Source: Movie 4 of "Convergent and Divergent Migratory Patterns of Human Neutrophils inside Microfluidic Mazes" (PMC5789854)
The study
The authors load human blood neutrophils into microfluidic mazes, set up gradients of one or two chemoattractants from a reservoir, and track how individual cells move, with or without inhibitors of signalling pathways.

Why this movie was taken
It is an inhibitor test. The neutrophils are treated with LY294002 (PI-3 kinase inhibitor; 50 µM in the methods) and exposed to combined gradients of fMLF (10 nM) and IL-8 (10 nM). One maze is shown, with no untreated control alongside. It is a grid of orthogonal channels, 10 × 10 µm in cross-section, with nodes 50 µm apart; the maze is about 550 µm long and 350 µm wide. Its long axis is horizontal here. The cell-loading channel is on the left and the chemoattractant reservoir, the source of the gradient, appears to be on the right. Label-free, transmitted-light-type greyscale images, 10X objective, 37 °C; no fluorescent marker. The framing of the maze differs between first and last frames. Printed clock 0 to 180 min, 91 frames, so about 2 min per frame. No scale bar.

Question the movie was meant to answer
How do neutrophils treated with the PI-3 kinase inhibitor move when exposed to both chemoattractants, and where do they go in the device over 3 hours?

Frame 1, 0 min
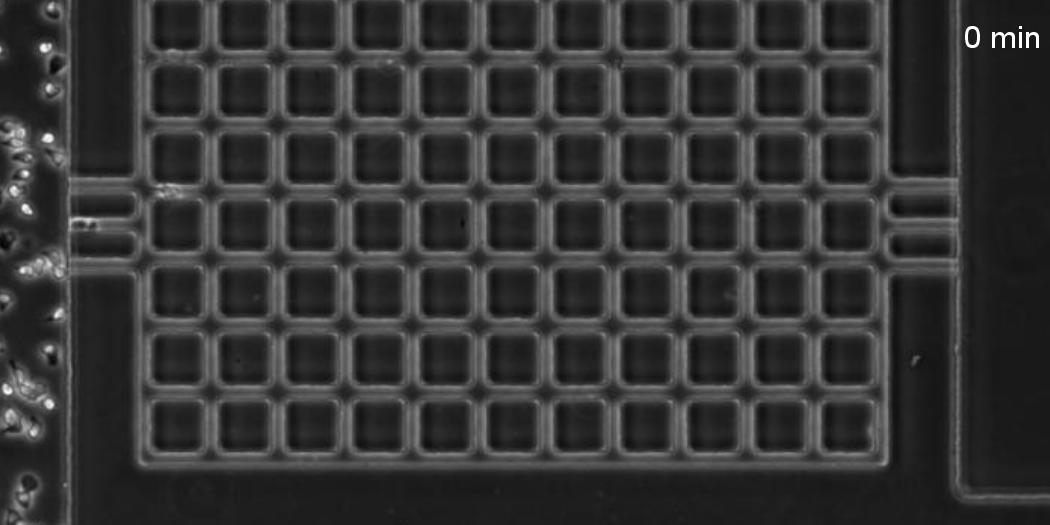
Human neutrophils wait in the loading channel, connected by three short entry channels to a maze that leads to the chemoattractant reservoir on the far side. Neutrophils normally sense fMLF, a bacterial-type peptide, through formyl peptide receptors, and IL-8, a host signal, through CXCR1 and CXCR2. Both receptor types act through Gi proteins. Their Gβγ subunits activate PI3Kγ, and the resulting PIP3 helps drive Rac and actin assembly at the leading edge, while myosin contracts the rear. Other work shows that neutrophils can still polarise, migrate and chemotax without PI3K activity [PMC2518103], and parallel routes such as p38 MAPK are thought to matter more for fMLF than for IL-8. The experiment asks whether cells with PI3K blocked still enter, stay polarised, choose up-gradient turns at nodes and reach the source. At 50 µM, LY294002 can also hit other kinases, such as mTOR.

Recruitment has barely begun. Most cells are still in the loading channel, some round and bright, others spread or clustered, including a group at the lowest entry. One neutrophil already lies lengthwise in the middle entry, and another granular, elongated body, probably a neutrophil, occupies the first channel segment beyond the upper entry. The rest of the visible maze and reservoir look empty, but one long edge of the maze lies outside the view, so cells there would be missed. A single frame cannot show whether the cells inside are crawling or were carried in during loading.

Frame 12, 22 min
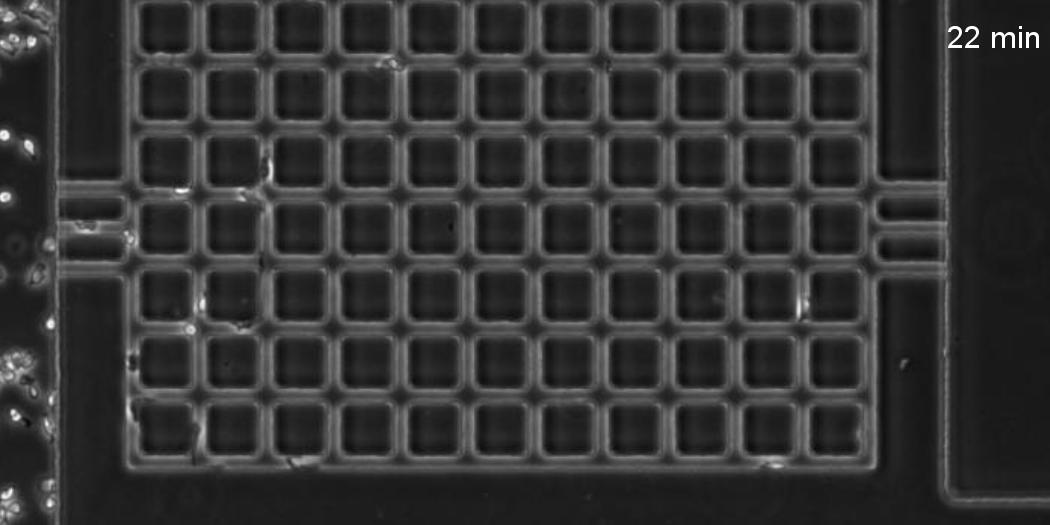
PI3K-inhibited neutrophils still enter, polarise and crawl, so at this dose the drug has not stopped motility. The elongated body just inside the upper entry at 0 min now looks like a crawling neutrophil: its probable track crosses almost the whole maze with sideways detours, a net advance of roughly 20 µm/min. A second cell appears to run along an outer edge from about 12 min, at about 35 µm/min if it is the same cell throughout. Both are near the reservoir end, but none is seen in its exits. Cells nearby turn sideways or linger while these two advance, which argues against bulk flow.

Most later entrants remain in the entry-side third, elongated along side channels and the entry wall. One early entrant, just inside the entry wall at 2 min, probably crawls to a node by 6–8 min and then stays parked there, rounded, so it could move before it stopped. PI3K-independent signals, perhaps p38, could sustain actin protrusion and persistence, with weaker steering at nodes. Normal cell-to-cell variation could produce the same split, and there is no control here.

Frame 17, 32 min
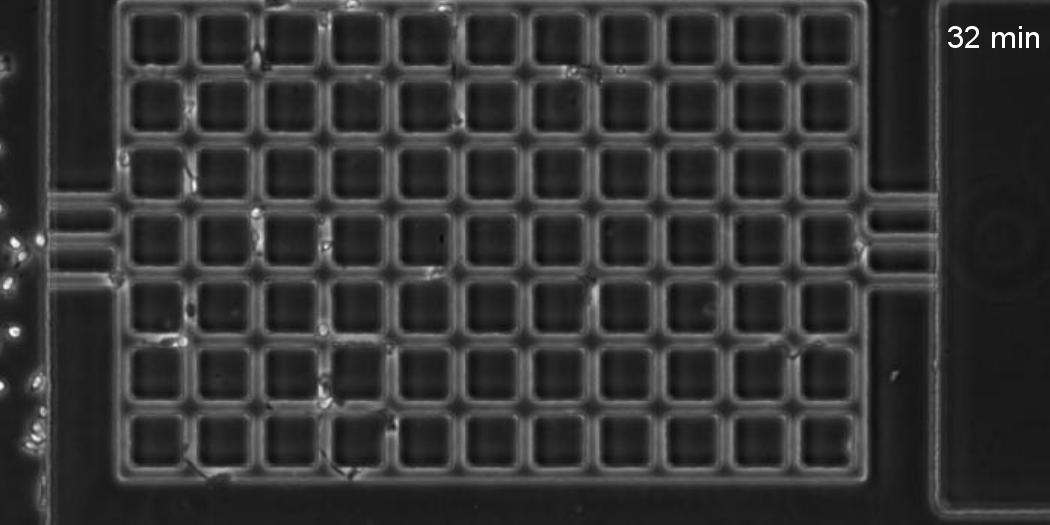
The first cell completes the maze with PI3K inhibited, so neutrophils at this dose can still find the exit, but it does not stay out. That inner cell overshoots the exits by a block or more along the last columns, then corrects and lies in the upper exit by 28 min. At 30 min a cell straddles the mouth of the middle exit, partly in the reservoir, and at 32 min it is back inside, at the maze end of that exit. No other cell is near, so the leader reached the source and re-entered, perhaps because the gradient flattens there or its receptors desensitise.

The edge runner reaches the corner, then turns inward and back by one column instead of exiting. At 32 min it is stretched into both branches of a node, a sign of two fronts competing within one cell.

Recruitment continues through all three entries, and the followers spread over the entry-side half. One probable track gains about three columns in 8 min (net roughly 20 µm/min), so the earlier crowding near the entry partly reflected late arrival. The rounded cell stays parked as others pass, so its arrest is its own, not a blocked maze.

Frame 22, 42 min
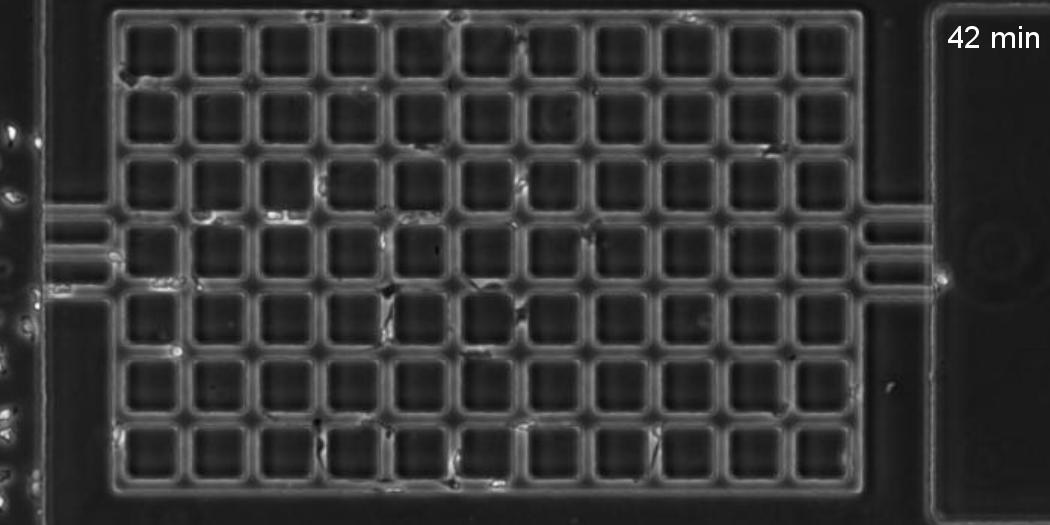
The exit-side neutrophil corrects its reversal: from the middle exit it slips one short segment sideways into the lower exit, stretches through by 36 min and reaches the reservoir mouth by 38 min. It then rounds up and stays there through 42 min. The turn-back was therefore brief, and its steering survives PI3K inhibition. At the mouth the gradient is probably shallow, giving little directional cue, and the cell is no longer confined by channel walls.

The edge runner appears to pay for its split front. The single cell stretched both ways at 32 min is replaced by two separate bodies at 34 min, about one and a half to two blocks apart, and no other cell is seen arriving. One stalls on the end wall; the other circles a block and slows. Tearing is the simplest reading, though 2 min steps leave room for a hidden second cell. Other work finds that neutrophil-like cells normally retract one front before breaking [PMC10150694].

The followers now spread past mid-maze. One along the upper side pauses at a node around 36–38 min, then gains about two columns by 42 min, probably as one protrusion wins. New cells enter repeatedly, some in file along the straight row from the upper entry. The rounded cell stays arrested after an elongated neighbour leaves its side.

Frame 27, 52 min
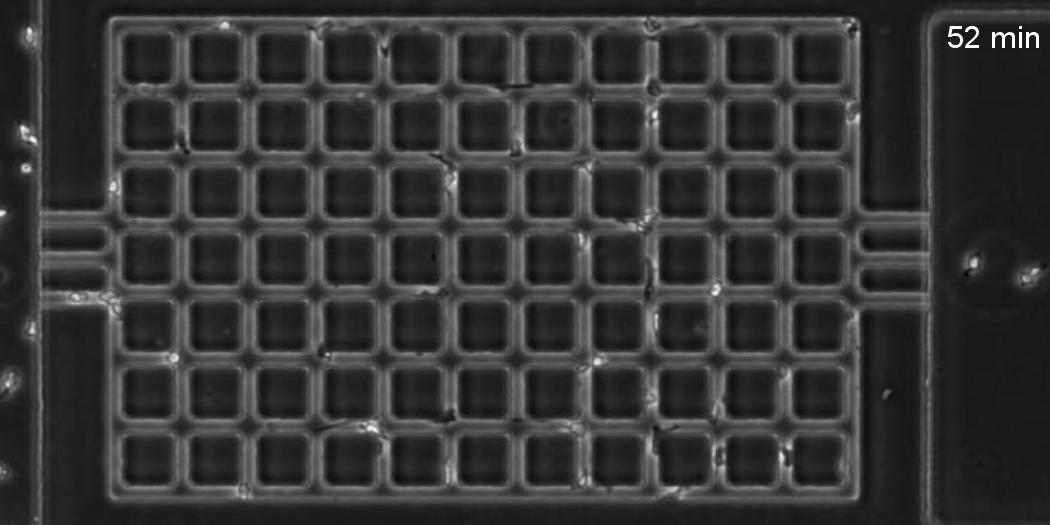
A second neutrophil now exits with PI3K blocked, so completing the maze is not a one-off. A cell in the upper reservoir-side columns at 42 min probably reaches the end wall at 44 min and lies in the upper exit at 46 min, without the first cell's long overshoot. By 50 min two cells are in the reservoir. The first cell's rounding at the mouth was only a pause: it has left by 44 min, and the apparent same cell changes shape and turns back sideways. That suggests crawling with little directional cue, though open-reservoir drift could contribute.

The followers now occupy the reservoir-side third. Two probable upper-edge runners together average roughly 40 µm/min between 44 and 48 min, and by 52 min cells are at the far corner and on the end wall. PI3K-independent Rac and actin activity probably sustains this persistence, while side-channel detours continue. In contrast, the end-wall body left by the split edge runner creeps toward the lower exit at only about 6 µm/min, as a fragment or injured cell might.

Entry comes in bursts: the entries are clear at 48–50 min, then refilled. The rounded cell stays arrested even as neighbours crowd against it and leave.

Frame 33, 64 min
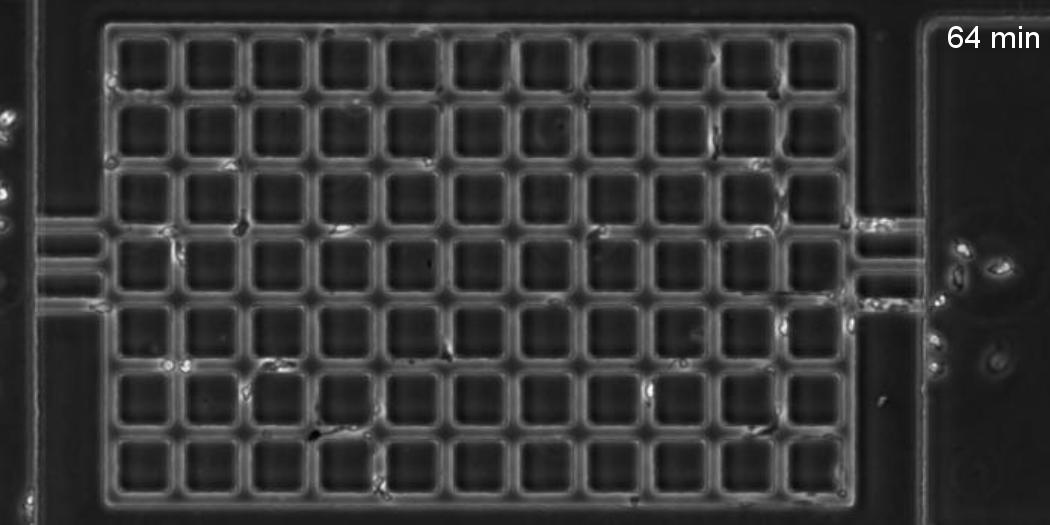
Exit becomes a steady stream: PI3K-inhibited neutrophils that had reached the far third now leave through all three exits. Two cells lie in the visible reservoir at 52 min and about seven at 64 min, with more stretched through the upper and lower exits. One end-wall cell probably follows the wall to the upper exit and is at its mouth by 56 min, at roughly 30 µm/min. Others converge along the inner columns and the rows leading to the exits from 60 min, so the delay was largely travel time. Some still detour into corners, but directional bias clearly survives. PI3K-independent Rac and actin activation could sustain it, though without a control its efficiency cannot be judged.

The source does not hold every arrival. The second cell to exit is back at the middle mouth by 54 min and may be the one at the maze end of that exit at 56 min, repeating the leader's re-entry, although crowding makes that link uncertain. Other arrivals remain near the mouths, moving along the wall or inward in different directions, which argues against simple drift. Loss of directional cue suffices, but neutrophil-derived attractants could also hold them there.

New cells keep entering at the loading side. The arrested cell stays put, and by 64 min a second rounded cell sits beside it, probably the elongated neighbour seen at 62 min.

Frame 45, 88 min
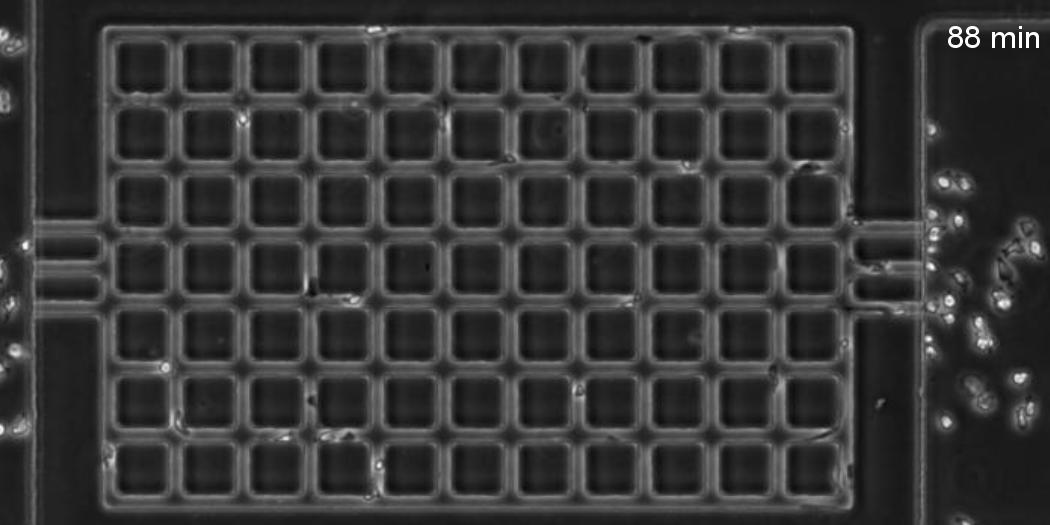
Exit continues at a steady pace, so PI3K-inhibited neutrophils keep completing the maze. The visible reservoir population rises from about seven to roughly 25–30, while cells remain stretched through the exits, mainly the middle and lower ones at 88 min. Cells also reach the edge of the view, so this count may miss some arrivals. Inside, the first large wave is draining: the maze holds about a quarter fewer cells than at 64 min, because exit now outpaces entry. Entry still comes in bursts, with cells in the upper and lower entries at 72 min and again in the lower at 84 min.

A tight group forms at the exit mouths by 68 min but loosens by 72 min and spreads outward by 76 min. That weakens the idea of a stable, self-reinforcing swarm; simultaneous arrival followed by weakly guided crawling is enough to explain it, though LTB4 could still support the small, shifting groups seen later.

The second rounded cell beside the arrested one has moved on by 66 min, so its rounding was temporary. The arrested cell keeps its place, briefly hidden by a passing neighbour at 68 min, and several slow bodies linger in the low channels and along the edges, showing that progress is still uneven.

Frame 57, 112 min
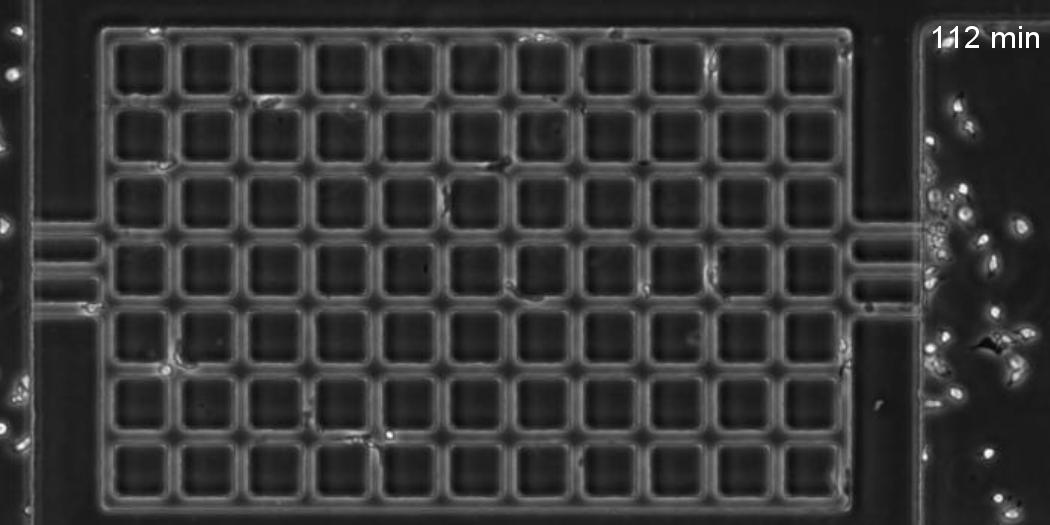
PI3K-inhibited neutrophils keep entering, crossing and leaving nearly two hours in, so the early directional success was not a brief burst. Cells bend from the end wall into the upper exit at 92 min, and a file of several packs the lower exit at 104 min. That file has cleared by 106 min, leaving cells crowded just outside. At 108 min the reservoir half of the same exit is occupied again although none was visible close behind, so some probably crawled back in before emerging by 112 min.

The first wave has now largely drained. Entry continues in small bursts but no longer replaces the leavers, and the maze holds about a third fewer cells than at 88 min, under half its peak near 54–60 min. The far third empties most.

The visible reservoir population nevertheless holds at roughly 25 to 30. Outward crawling beyond the view probably balances new arrivals; this is not evidence that exit has stopped.

About ten cells bunch at the mouths at 92 min, disperse by 96 min, and other groups form later, including one along the wall at 112 min. Clustering is thus recurrent but short-lived: paired exits and weak cues suffice, though LTB4 may contribute. Some reservoir cells look dark and flattened, suggesting adhesive spreading. The rounded cell is still arrested, and slow bodies persist in the low rows.

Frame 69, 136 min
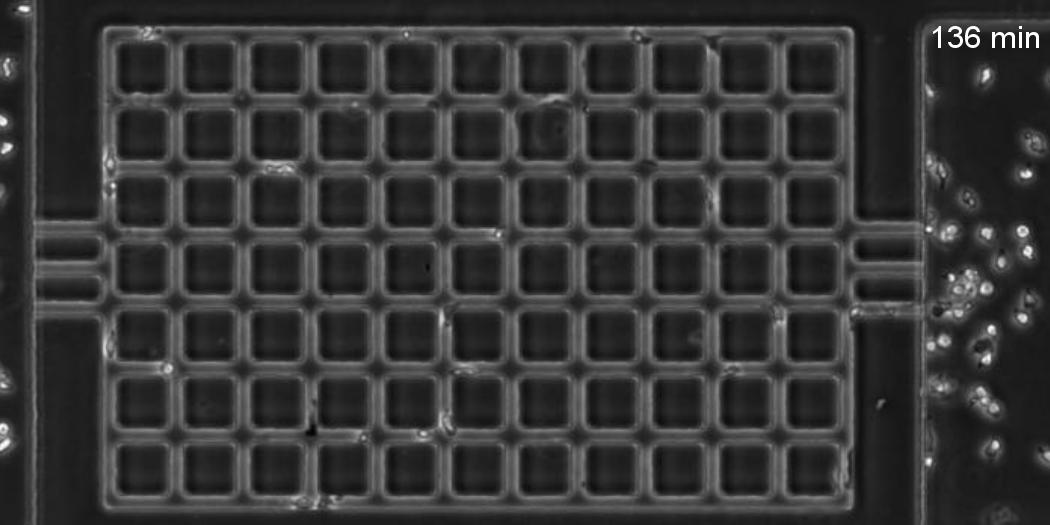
PI3K-inhibited neutrophils are still steering through the maze past two hours, so the signals driving polarity and turning have not run down. Cells gather where the end wall meets the middle and lower exits by 120 min and stretch out through the middle one at 122–128 min. Sustained chemoattractant input through PI3K-independent routes could support this, but the gradient itself is not visible. Traffic also runs the other way: a cell at the reservoir mouth of the lower exit at 128 min works its way inward and lies at the maze end by 136 min, roughly 50 µm at about 6 µm/min. So high local attractant does not trap every arrival; a flattened gradient or desensitised receptors could release it. Entry looks sparser, with a cell in the upper entry at 128 min and others along the entry wall at 136 min.

A slow minority is clearer now. One compact cell in the low rows creeps about 25 µm in 24 min, roughly 1 µm/min, against 20–40 µm/min for earlier runners, others shuttle slowly along the edges and end wall, and the arrested cell stays fixed. Variable sensitivity to the drug, cell fragments, or poor cell health could explain this.

In the reservoir, roughly 35 cells form chains and clumps that keep rearranging, with a compact group off the lower exits at 136 min. Cell contact or LTB4 may contribute, but no stable swarm has formed.

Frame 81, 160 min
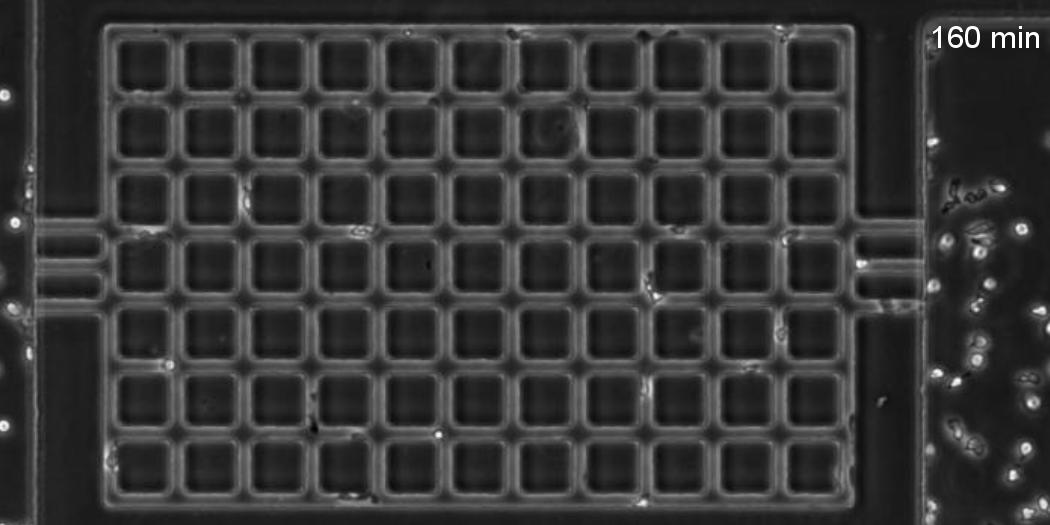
PI3K-inhibited neutrophils still cross after two and a half hours, so polarity persists in many of them, but traffic at the exits is now two-way. One cell follows the last row into the upper exit and nears its mouth at 144–146 min. Meanwhile another, in the mouth of the middle exit at 146 min, crawls inward and reaches the maze end by 150 min, at about 6 µm/min. It then shuffles around that junction and lies compact in the exit's inner end at 160 min. A cell at the upper junction at 148 min crawls away along the end wall toward the far corner; it may be the upper-exit cell turning back, as no other was seen nearby. At 158–160 min another moves inward along the lower exit. Weak gradients or desensitisation near the source could release cells like this. Recruitment persists at a low rate, with a cell in the upper entry at 144 min and another just beyond it at 160 min.

In the reservoir, a tight rosette forms by 148 min, loosens by 152 min and is dispersed by 156–160 min, leaving roughly 25–30 visible cells. This again fits transient contacts better than a self-sustaining swarm, although LTB4 could contribute.

The low-row creeper covers only about 10 µm and is compact at 160 min, probably losing polarity. The arrested cell remains fixed even as an elongated neighbour comes alongside at 156 min.

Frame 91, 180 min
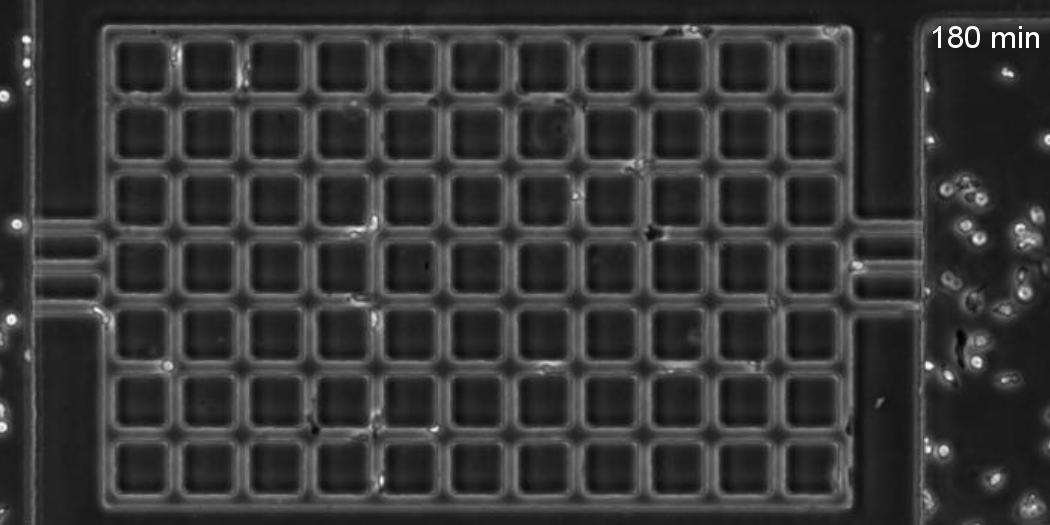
PI3K-inhibited neutrophils are still entering and steering at three hours, although net exit slows as the last columns run short of fast cells. The cell backing in through the lower exit reaches its maze end at 162 min. At 164 min two cells lie in the row leading to that exit, perhaps including this one; by 166 min one is probably back in the exit, and another turns along the end wall toward the middle one. The lower exit then clears. Renewed entry, through the lower channel at 164 min and the upper at 170–174 min, partly refills the maze's first two thirds, so the lull probably reflects supply rather than lost responsiveness.

Slow cells are also visible near the source: one in the far upper corner from 164 min, one shuttling within a single inner segment, one creeping on the lower end wall, and the cell held at the inner end of the middle exit, which alternately stretches and rounds. That last one appears to be the neutrophil that came back in from the reservoir and has not left since, so it still makes protrusions but no net progress. Weak polarity, desensitisation or a flat gradient could explain this. The arrested cell holds its node to the end.

Reservoir groups keep reshuffling among roughly 30 cells. Overall, PI3K appears dispensable for completing the maze here; effects on speed or efficiency need the missing control.

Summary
Neutrophils sense fMLF and IL-8 through Gi-coupled receptors, which normally activate PI3K alongside parallel routes to Rac, actin assembly at the front and myosin contraction at the rear. Here LY294002-treated cells still polarise, crawl and turn at nodes. At 0 min most wait in the loading channel. By 22 min two probable leaders have nearly crossed at roughly 20–35 µm/min. The inner one reaches the reservoir mouth at 30 min, re-enters, then leaves through the lower exit at 36–38 min; the edge runner appears to tear in two at a node at 32–34 min. A second cell leaves around 46–50 min. Maze occupancy peaks near 54–60 min, then falls by more than half by about 110 min as the first wave drains. All three exits are in use by 64 min. The visible reservoir holds about seven cells then, roughly 25–30 by 88 min and about 25–40 afterwards, probably because later arrivals crawl out of view. Entry continues in bursts to 180 min. Late exit traffic runs both ways, reservoir groups are short-lived, and a slow minority creeps or stays rounded.

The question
The treated neutrophils enter, cross with sideways detours, and accumulate in the source reservoir over three hours; a few stall and some turn back. The 0, 42, 64 and 136 min frames show this shift from loading channel to reservoir, and at 180 min cells are still in transit. The movie answers where they go clearly, and how they move partly: persistent crawling with a bias toward the source, faster in some cells than others. It cannot say whether PI3K inhibition slows or misdirects them, because there is no untreated control with these attractants. Nor does it show the gradient, the separate roles of fMLF and IL-8, or how completely PI3K is blocked.

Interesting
1. Cells re-enter the maze from the reservoir: the leader at 30–32 min, and others at 128–136, 146–150 and 158–162 min, the last three slowly. Similar returns occur in the companion movies toward LTB4 alone without inhibitor and toward LTB4 plus C5a with it, so they do not require PI3K block. A shallow gradient or receptor desensitisation could explain them. I am confident of the returns, not of the cause. Test with a dye-calibrated gradient of varied steepness, and score returns with and without inhibitor.

2. The edge runner stretches into two branches and apparently splits, leaving two slower bodies. In other work, neutrophil-like cells usually retract one front without breaking [PMC10150694]. Two-minute steps leave some doubt. Film faster with nuclear and membrane labels, and compare how often cells break with and without LY294002.

3. One rounded cell stays at a node from about 8 to 180 min as others pass. The companion LY294002 movie has two such cells, and two uninhibited companion movies show none, but attractants and perhaps donors differ and the numbers are tiny. They could be drug-sensitive, desensitised or dying. Add viability and phospho-Akt readouts, and compare the stalled fraction with vehicle and PI3Kγ-selective inhibition.

